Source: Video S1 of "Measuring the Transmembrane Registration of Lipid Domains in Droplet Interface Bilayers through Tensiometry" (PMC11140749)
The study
The authors bring two lipid-coated aqueous droplets together in oil so that a model lipid bilayer forms between them (no cells), and use droplet shape and electrical measurements to study how lipid domains in the two leaflets influence each other.

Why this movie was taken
It is a sample of the contact angle image processing, for the symmetric mixture (both droplets DPhPC:brain sphingomyelin:cholesterol 1:1:1, normally in hexadecane). Which heating protocol was used is not stated; membranes formed at 50 °C were cooled for about 20 min, with the droplets repositioned by hand. Single panel, bottom view through an inverted microscope, no fluorescence. The droplets sit on agarose-tipped silver/silver chloride electrodes. MATLAB overlays mark the fitted droplet outlines and centres and lines to the two points where the circles overlap, which define the membrane's minor axis; the blue lines are probably tangents. Labels give time (apparently seconds, 6 per numbered frame), frame number and angle (summed contact angle). Many file frames are repeats. No scale bar.

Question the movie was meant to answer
Does the contact angle between the droplets, and the membrane between them, change over time, and if so how?

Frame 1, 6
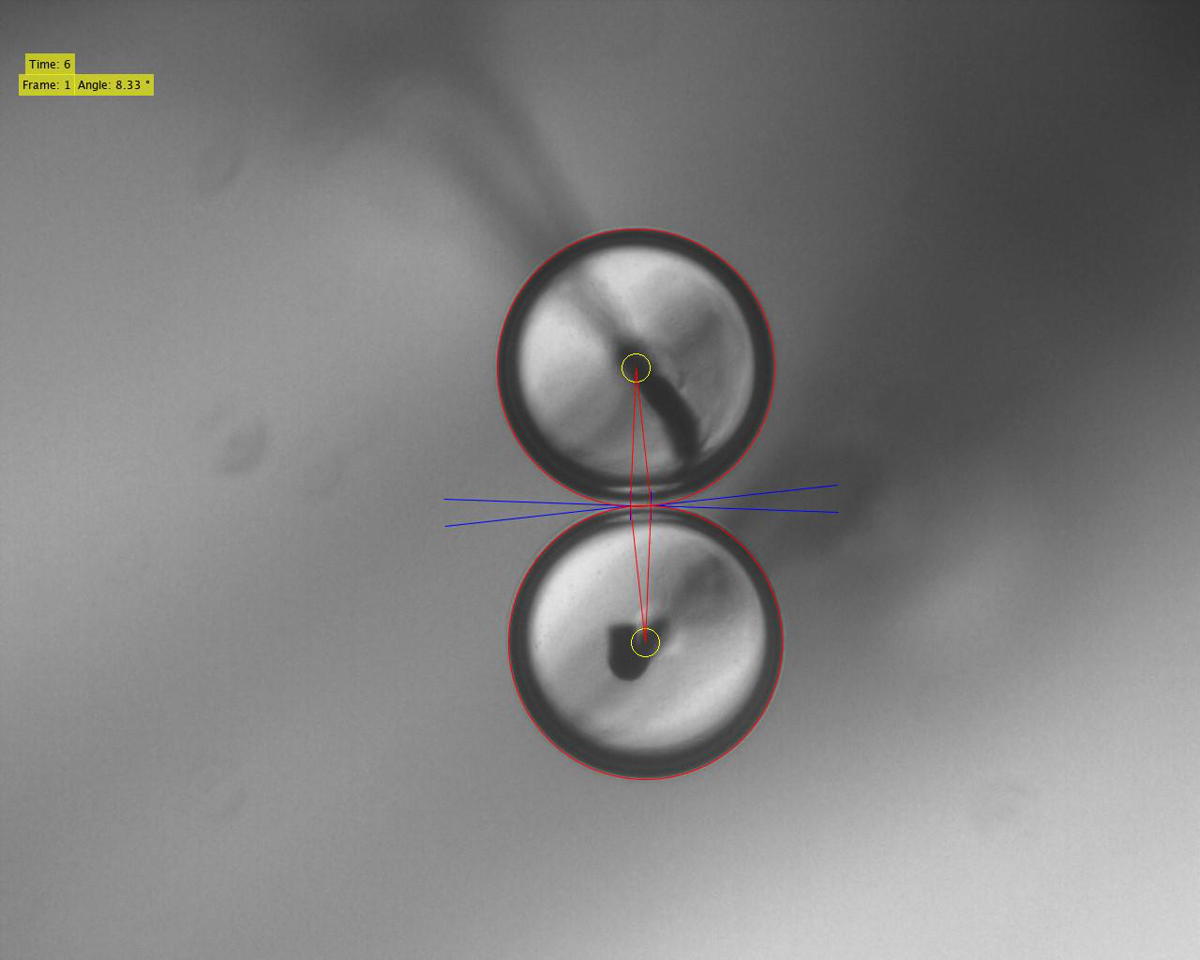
Two water droplets sit in oil, probably hexadecane, each held on an agarose-tipped electrode that shows as a dark shape inside it. DPhPC, sphingomyelin and cholesterol assemble into a monolayer at each water–oil surface, headgroups in the water and tails in the oil. When two such monolayers meet and squeeze out the oil between them, their tails pair into a bilayer. The droplets then flatten together until the bilayer's tension balances the pull of the two monolayers, so the contact angle reports how strongly the leaflets adhere relative to monolayer tension.

In related membranes, sphingomyelin and cholesterol pack into ordered domains within fluid, branched-chain DPhPC. Both leaflets here can form them, and the experiment asks whether their alignment across the membrane alters its tension. The domains themselves are unlabelled and cannot be seen.

At present the droplets barely adhere: both remain almost perfectly round, meet over a chord less than a tenth of their diameter, and give a summed angle of 8.33°. By the tension balance, that means an adhesion energy of only about 0.5% of the monolayer tension. Probably an oil film still separates most of the contact, or a bilayer is just starting; so small an overlap is sensitive to fitting error and cannot distinguish these.

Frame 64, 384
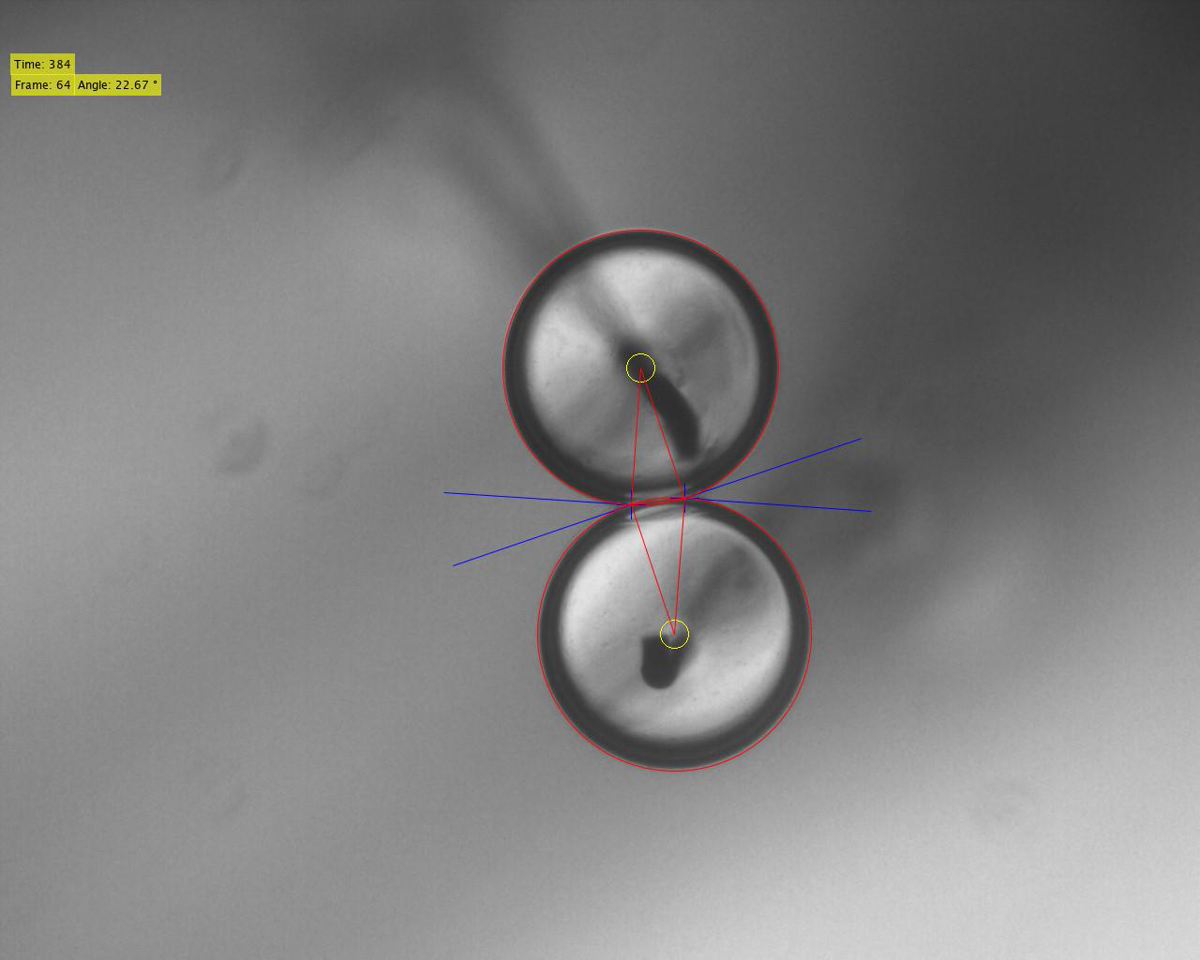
The two monolayers at first only touch, then zip together into a bilayer in one abrupt step. The summed angle reads just 0.91° at clock 24, with the outlines barely meeting, and 22.95° at 42. It dips once to 19.7° and then wavers between about 26° and 31° until clock 330, with the contact spanning nearly a quarter of a droplet diameter. Probably oil drained from between the droplets and lipid tails met over a spreading patch, pulling the droplets together until the tensions balanced. A typical 27–28° corresponds to an adhesion energy of about 6% of monolayer tension, still weak, as hexadecane retained in the bilayer core could explain.

The angle then falls to 22.67° and the contact shrinks to about a fifth of a diameter, so the membrane is partly unzipping. From clock 258 to 384 one electrode travels sideways by about 15% of a droplet diameter, partly in jumps, and carries its droplet around its partner, so manual repositioning is the likeliest cause. In other DPhPC bilayers in hexadecane, moving one anchored droplet against the other zips and unzips the contact (PMC4562232). Cooling or domain ordering could also raise bilayer tension, but this trace cannot separate them.

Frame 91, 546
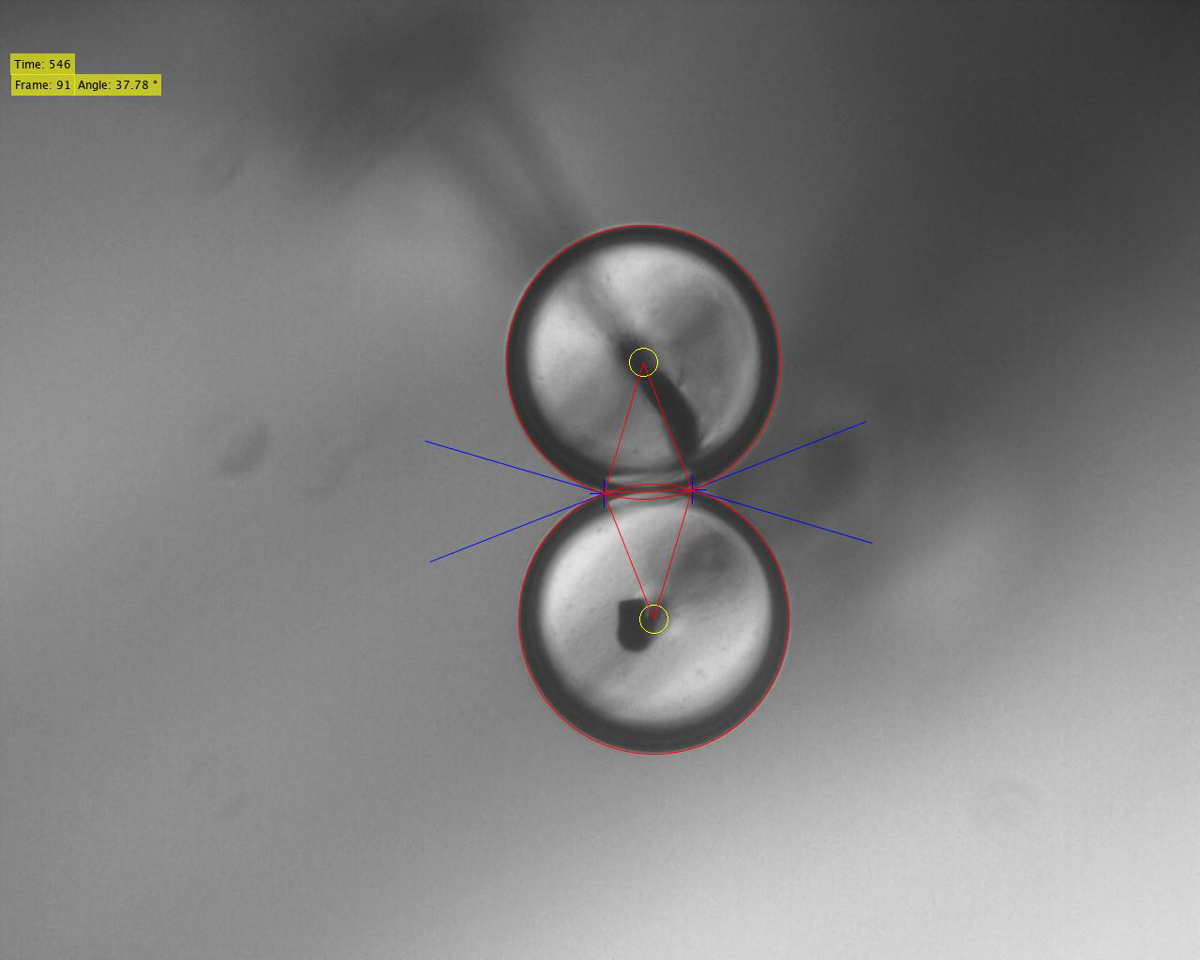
The two monolayers zip back together and the bilayer grows past its earlier plateau, mainly in steps that coincide with electrode moves. The summed angle jumps from 22.67° to 32.2° at clock 402, just as one electrode swings back and toward the membrane by about 8% of a droplet diameter. A smaller electrode move accompanies 36.6° at 438, after which the angle relaxes to 29.4° and then 33–35° with no matching electrode jump. A third move, about 9% of a diameter, accompanies the rise to 37.78° at 546. The contact now spans about a third of a droplet diameter, up from a fifth, and adhesion energy rises from about 4% to about 11% of monolayer tension, if the angle is at equilibrium.

That condition is doubtful here, because pressing anchored droplets together enlarges their contact in other DPhPC bilayers in hexadecane, where the oil's viscosity also delays unzipping (PMC4562232). Handling therefore probably drove most of this rise, and the earlier loosening was reversible, which weakens a lasting effect of cooling as its cause. Loss of oil from the membrane core or alignment of ordered domains across the leaflets could help hold the larger contact, but neither is visible here.

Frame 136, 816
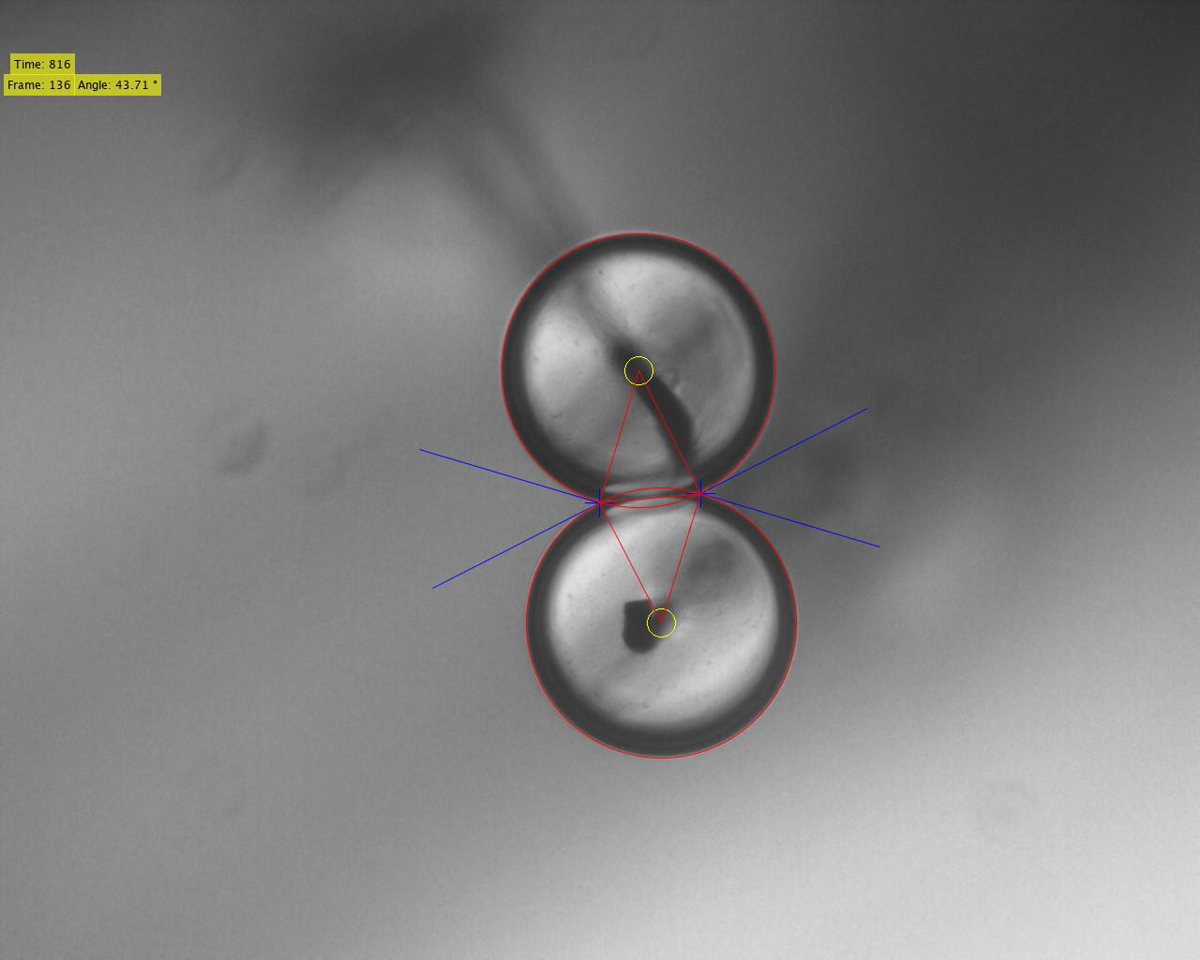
The bilayer now gains area while both electrodes stay almost in place, then settles into the steadiest state so far. The summed angle wavers between about 37° and 40° until clock 654, steps to 42.89° at 672, then stays at 42.0–43.7° to 816. The contact widens from about 32% to 37% of a droplet diameter as the droplet centres draw slightly closer. By the tension balance, adhesion energy grows from about 11% to 14% of monolayer tension. Both droplets keep nearly the same size, so monolayers are being recruited into the membrane without obvious droplet fusion or volume loss.

No electrode jump accompanies the step at 672, and the pair tilts by only about 3° over the whole interval, so direct handling explains this gain poorly, although slow relaxation after the last push could still contribute. The bilayer may be losing hexadecane from its core, and cooling may be promoting ordered domains that align across the leaflets. The angle alone cannot separate these. The narrow range at the end suggests a membrane close to its tension balance.

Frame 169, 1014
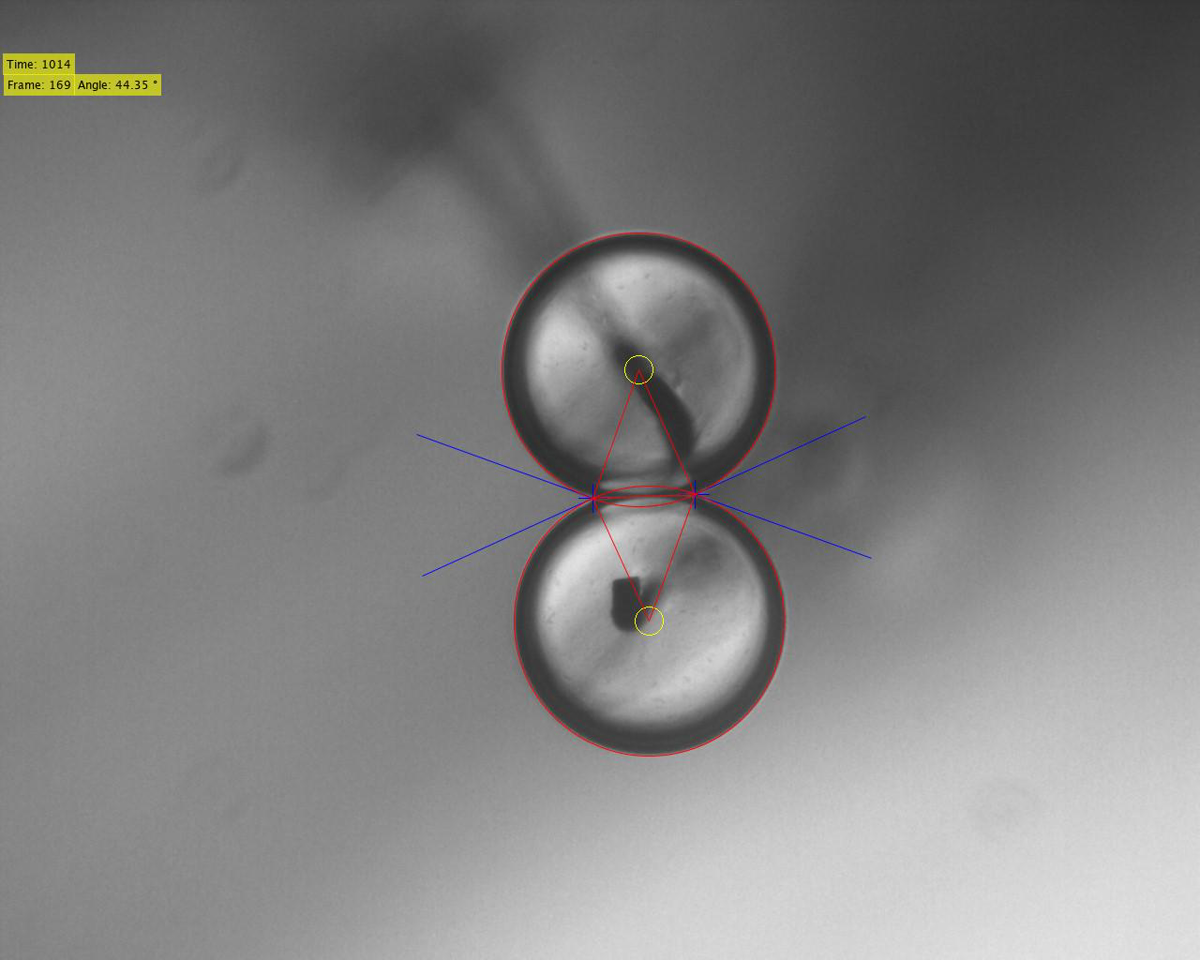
The bilayer gains area in one step as an electrode is moved, then holds its new size. Between clock 816 and 834 one electrode jumps toward the membrane and sideways by about 11% of a droplet diameter, the pair straightens, and the summed angle rises from 43.71° to 47.45°. It then scatters between 42.4° and 46.5° without further growth, ending at 44.35°. The readings after the move average about 45°, against 43° in the preceding two minutes, so roughly 2° of the gain is kept. The contact spans about 38% of a droplet diameter, and adhesion energy is about 15% of monolayer tension. Unchanged droplet sizes again argue against fusion or water loss.

The push probably pressed more monolayer into contact. The membrane keeps that area instead of unzipping, which could mean that the previous balance had not been fully reached, or that unzipping is slow. The low readings at 942 and 978 coincide with droplet edges that change less than the label, so part of each dip is measurement error.

Any hexadecane loss or domain alignment between pushes is too slow or too small to separate from this scatter. A stable angle could fit aligned domains, but does not demonstrate them.

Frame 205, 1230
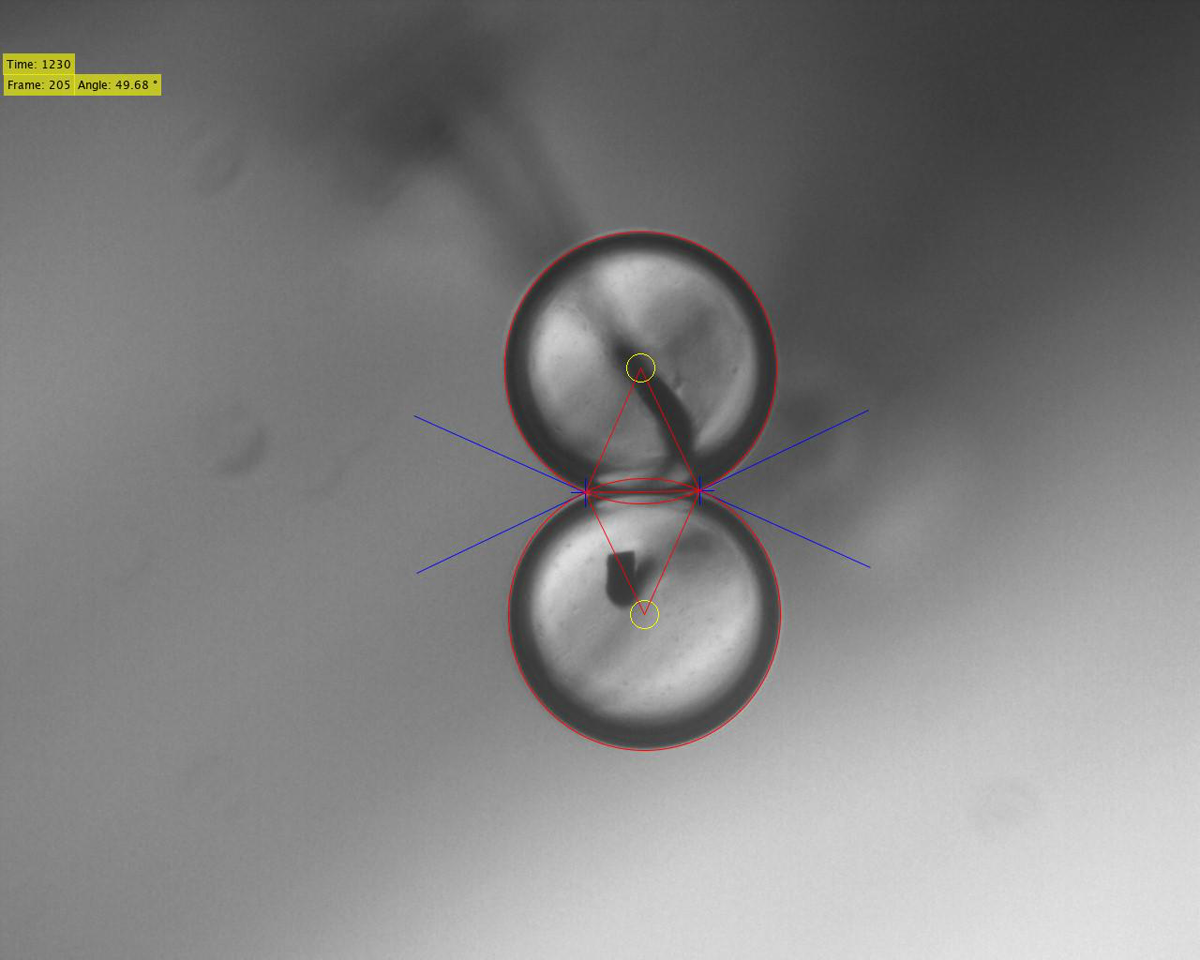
The bilayer gains a little more area, mainly around two further electrode moves, with no clear growth between them. At clock 1032 one electrode shifts toward the membrane by about 4% of a droplet diameter and the summed angle goes from 44.35° to 46.9°, peaking at 50.1° at 1068. It then reads only 44.1° and 42.2° at 1086 and 1104, but around this dip the outlines fit loosely and the droplets' own edges stay near 46°, so most of that apparent unzipping is fitting error. From 1122 to 1194 the angle rises only from 45.2° to 47.8°.

At 1212 and 1230 the electrode moves again, first to the side and then back, ending nearer the membrane, and the angle reaches 49.5–49.7°. The contact now spans about 40–42% of a droplet diameter, and adhesion energy is about 17–19% of monolayer tension. One fitted droplet shrinks by about 0.5%, too little to establish water loss.

Handling therefore accounts for much of this rise. Continued hexadecane loss, cooling or domain alignment could each lower bilayer tension relative to the monolayers, but between the pushes their effect cannot be told from scatter.

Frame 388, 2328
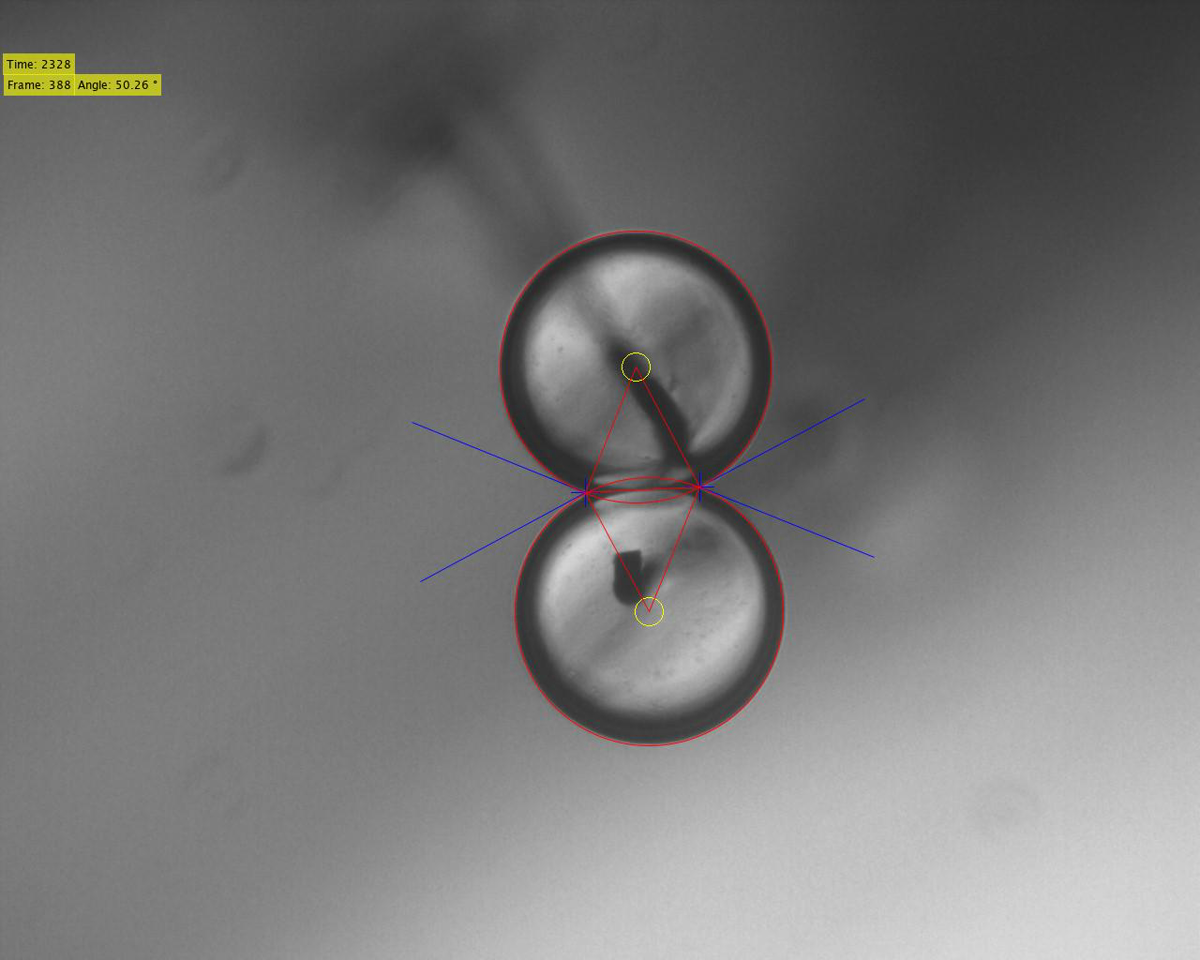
The bilayer keeps gaining area, but roughly ten times more slowly than before, and now without any abrupt electrode move. The endpoints suggest almost no change, 49.68° to 50.26°, but the first lies above its neighbours and single readings scatter from 45.5° to 53.3°. Over 18 minutes the typical summed angle rises by about 3°, from near 48° to near 51°. The contact widens from about 41% to 43% of a droplet diameter, and adhesion energy goes from about 17% to 19% of monolayer tension. The droplet centres also draw slightly closer, as zipping requires.

The 45.46° reading at clock 1410 coincides with a badly loose outline on one droplet, whose true edges give nearly 50°, so it is not unzipping.

The pair tilts by about 2–3° as the droplets slide in opposite directions, at least one with its electrode, yet the membrane holds, so lipid exchange with the monolayers probably keeps it near balance. One droplet's size falls by about 1%, too little to separate water loss from fitting or focus error.

With the pushes over, the remaining creep points to a slow process that lowers bilayer tension relative to the monolayers, such as hexadecane loss or domain growth and alignment, or to slow relaxation after the handling.

